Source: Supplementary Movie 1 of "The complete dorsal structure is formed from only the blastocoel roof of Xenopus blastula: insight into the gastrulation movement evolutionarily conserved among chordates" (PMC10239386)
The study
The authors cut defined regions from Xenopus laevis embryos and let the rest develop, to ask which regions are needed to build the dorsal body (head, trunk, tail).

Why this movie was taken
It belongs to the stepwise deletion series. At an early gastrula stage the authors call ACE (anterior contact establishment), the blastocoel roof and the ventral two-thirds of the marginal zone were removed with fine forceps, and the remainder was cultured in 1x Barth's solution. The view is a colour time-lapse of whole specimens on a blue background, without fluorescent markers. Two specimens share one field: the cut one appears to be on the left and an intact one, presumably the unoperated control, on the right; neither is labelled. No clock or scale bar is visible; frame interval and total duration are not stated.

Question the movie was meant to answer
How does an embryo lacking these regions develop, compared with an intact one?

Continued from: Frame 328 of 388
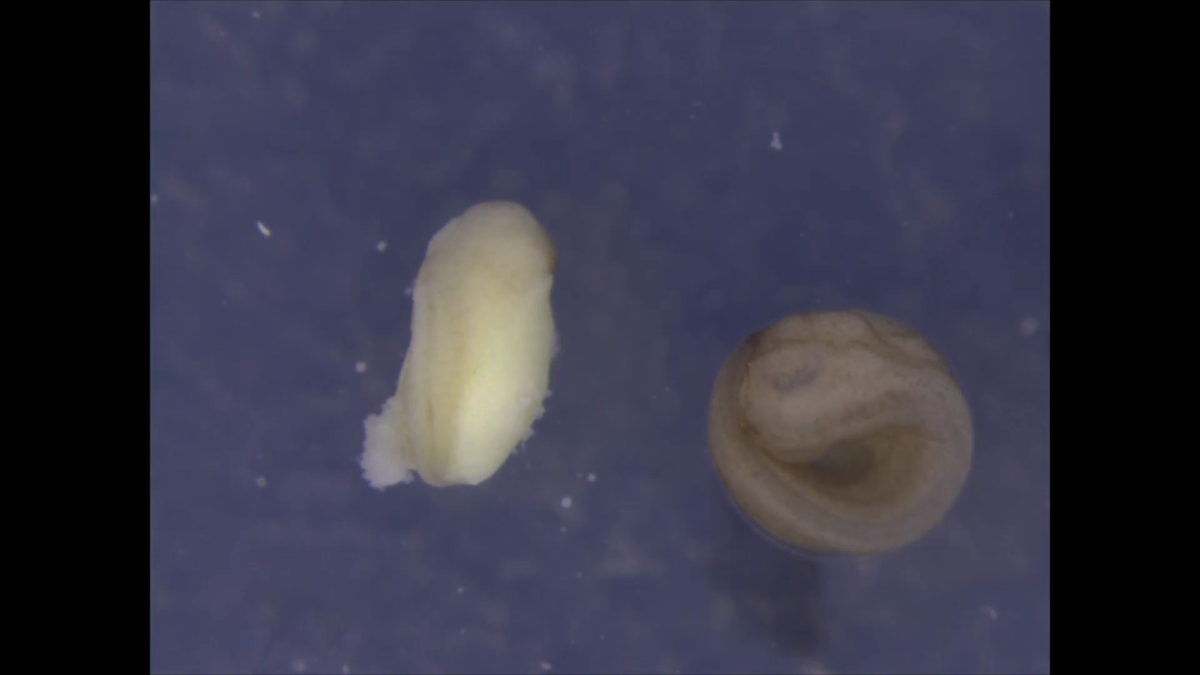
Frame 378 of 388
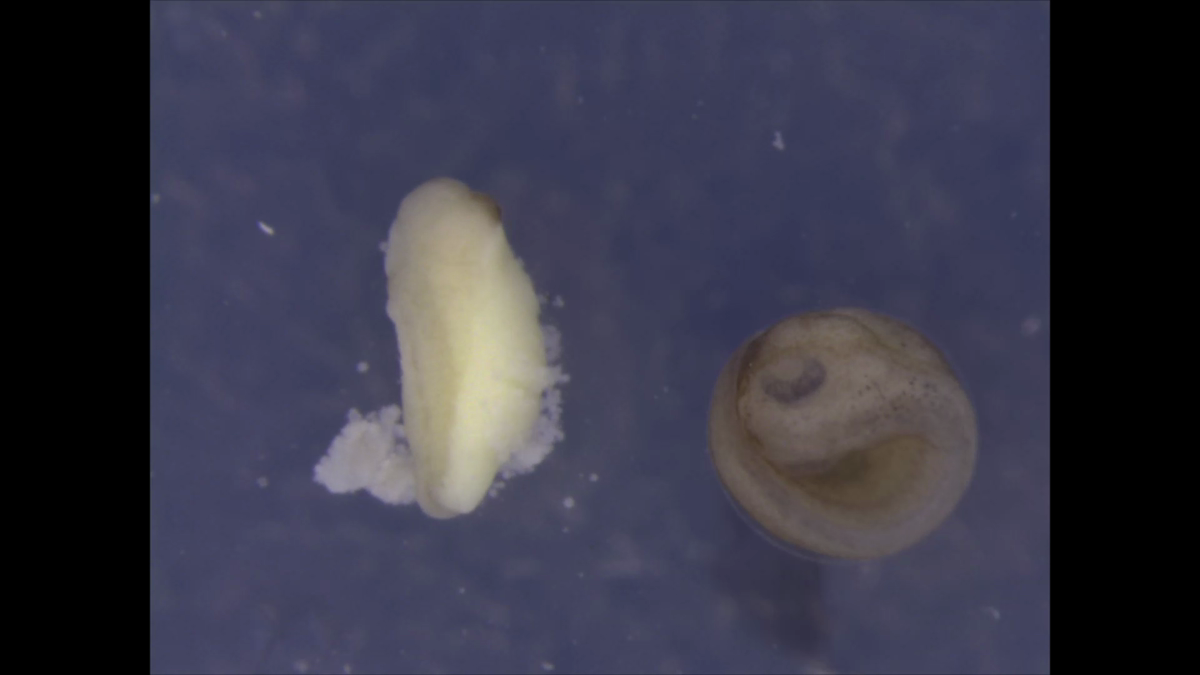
The dorsal remainder keeps extending its axis while losing loose cells from both flanks. It lengthens gradually by about a sixth, pushing out at both ends, and its blunt posterior end tapers into a narrow, rounded tip, possibly a weak tail bud. Its back becomes concave, and the dark patch returns as a compact bump under the head-like lobe. This favours a cement gland and anterior identity, although the explant is also rolling. Granular material now lines the bare endoderm as well, and the older mass spreads, so shedding from unskinned yolk seems widespread, yet the axial strip stays intact.

The intact embryo's grey oval sharpens into a crescent, much like a pigmenting optic cup with its choroid fissure, which strengthens the eye reading. Dark specks gradually appear along its flank, probably melanophores, which derive from neural crest. It has not hatched. The remainder shows neither eye nor specks on its visible side, so differentiation there appears incomplete or delayed.

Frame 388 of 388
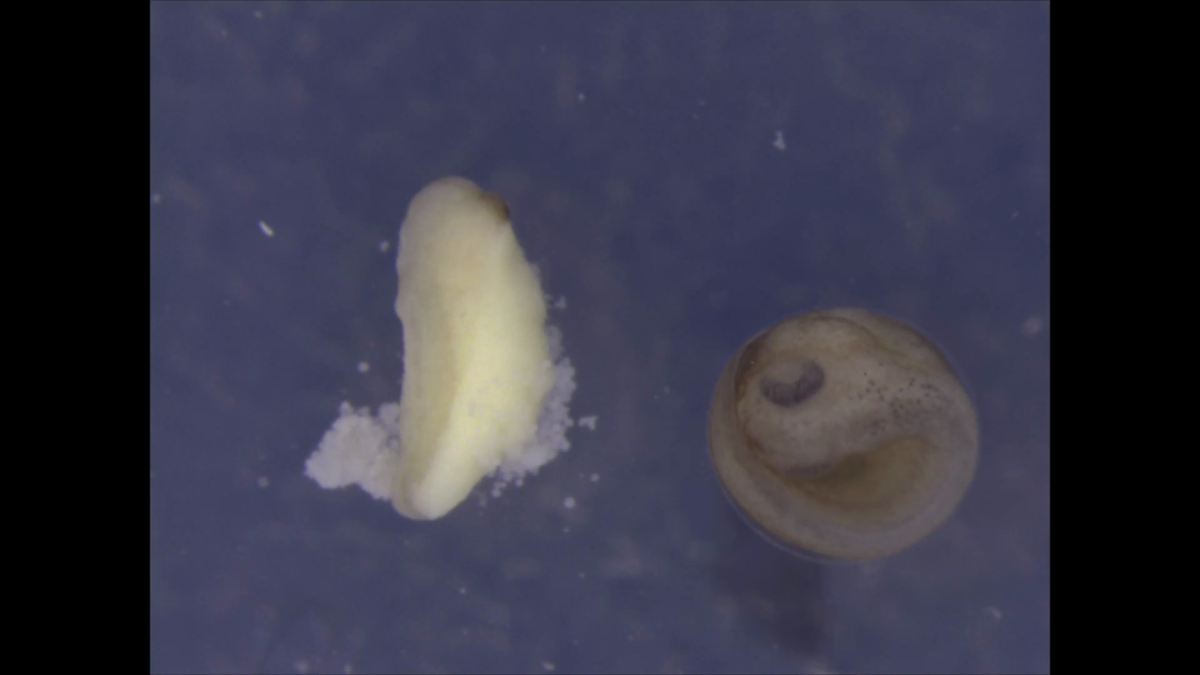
The dorsal remainder ends the movie with a head-like lobe, trunk-like axis and tapered posterior end, but without clear further elongation. Its head-like lobe shifts toward the yolk side while the posterior tip swings dorsally, mostly in the second half. This is largely a small pivot, although the more concave back may include axial bending. The dark patch becomes a more prominent bump, supporting a cement gland reading, though slight turning could also expose it. Granular material still lines the bare endoderm, and a small clump appears free beside it late on, so loose cells or debris are probably still coming away.

In the intact embryo, the eye crescent darkens and the flank specks become darker and more distinct, as expected if retinal pigment and melanophores are accumulating melanin. It has still not hatched. The remainder shows no comparable eye or melanophores: the retained dorsal region can build an elongated axis, but under these conditions it neither encloses its yolk nor visibly matches the control's differentiation.

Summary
In *Xenopus*, the dorsal marginal zone contains the organizer, which patterns neighbouring tissue and drives axis elongation by convergent extension. Here the dorsal remainder, still carrying yolky endoderm, gastrulates without the removed roof and ventral marginal zone. Its open blastopore at frame 1 narrows by frame 16 and closes by frame 65. A pigmented midline groove, probably the bending neural plate, appears near frame 112 and is sharp by 131, close to when the intact embryo folds its own neural plate (about 100–112). The remainder then stays rounded until about frame 205 and lengthens steadily, by more than half, into a body with a head-like lobe (219–290) and tapered posterior tip (378–388), which derives from the former dorsal lip. Rolling complicates many shape changes but cannot explain the whole gain in length. Its endoderm stays largely bare. Ragged material, probably shed cells, is first exposed near frame 165 and accumulates on the explant from about 280. The intact embryo deflates abruptly between frames 150 and 151, as expected for expulsion of archenteron fluid (PMC10182286), then elongates further, curls inside its envelope, and forms a probable eye and melanophores by frame 378. It never hatches.

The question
The movie answers partly. An embryo lacking these regions closes its blastopore (frames 1–65), forms a midline groove (112–133) and builds an elongated axis with a head-like lobe and narrow posterior tip (219–388). Compared with the intact embryo, it is shorter, fails to enclose its yolk, and shows no eye or melanophores on its visible side at frame 388. The removed regions are therefore not needed for basic axis formation, but the remainder is incomplete or delayed. In earlier work, removing the roof alone at this stage left complete heads and only ventral epidermis missing (PMC4402005), so the bare belly is expected. Notochord, somites and brain cannot be identified without markers, the tail is uncertain, and there is one specimen per condition. The intact embryo's hidden blastopore and curled body also limit comparison.

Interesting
1. The blastopore closes from the ventral side too (frames 1–65), although most ventral marginal zone was reportedly removed. Convergent thickening, which all sectors of the marginal zone can perform before involution (PMC9064293), could act in whatever margin remains; endodermal movement or wound contraction could also contribute. Closure is clear, but the mechanism is a guess. Lineage-label the ventral vegetal cells and margin, then inhibit myosin or ablate the dorsal lip.

2. A dark patch lies at the end opposite the former dorsal lip, under the head-like lobe. It is clear from frame 166, partly rolls out of view near 290–330, and returns by 378. Cement glands form in *Xenopus* embryos whose roof was removed at this stage (PMC4402005), so anterior ectoderm was probably specified here too. I am moderately confident, because pigment at a folded cut edge could look similar. Test with *ag1* (*xag*) in situ hybridization, alongside *otx2* and *rax*.

3. Granular material accumulates beside bare endoderm and the posterior strip late on (about 280–388), while the axis stays intact. One early tag arises beside the probable closed blastopore (about 240–266). Without skin, yolky cells may lose adhesion or die, perhaps encouraged by the culture medium. Accumulation is clear, but its cellular origin is only probable. Trace labelled endoderm, stain for cell death, and test whether an ectodermal graft or different medium prevents it.

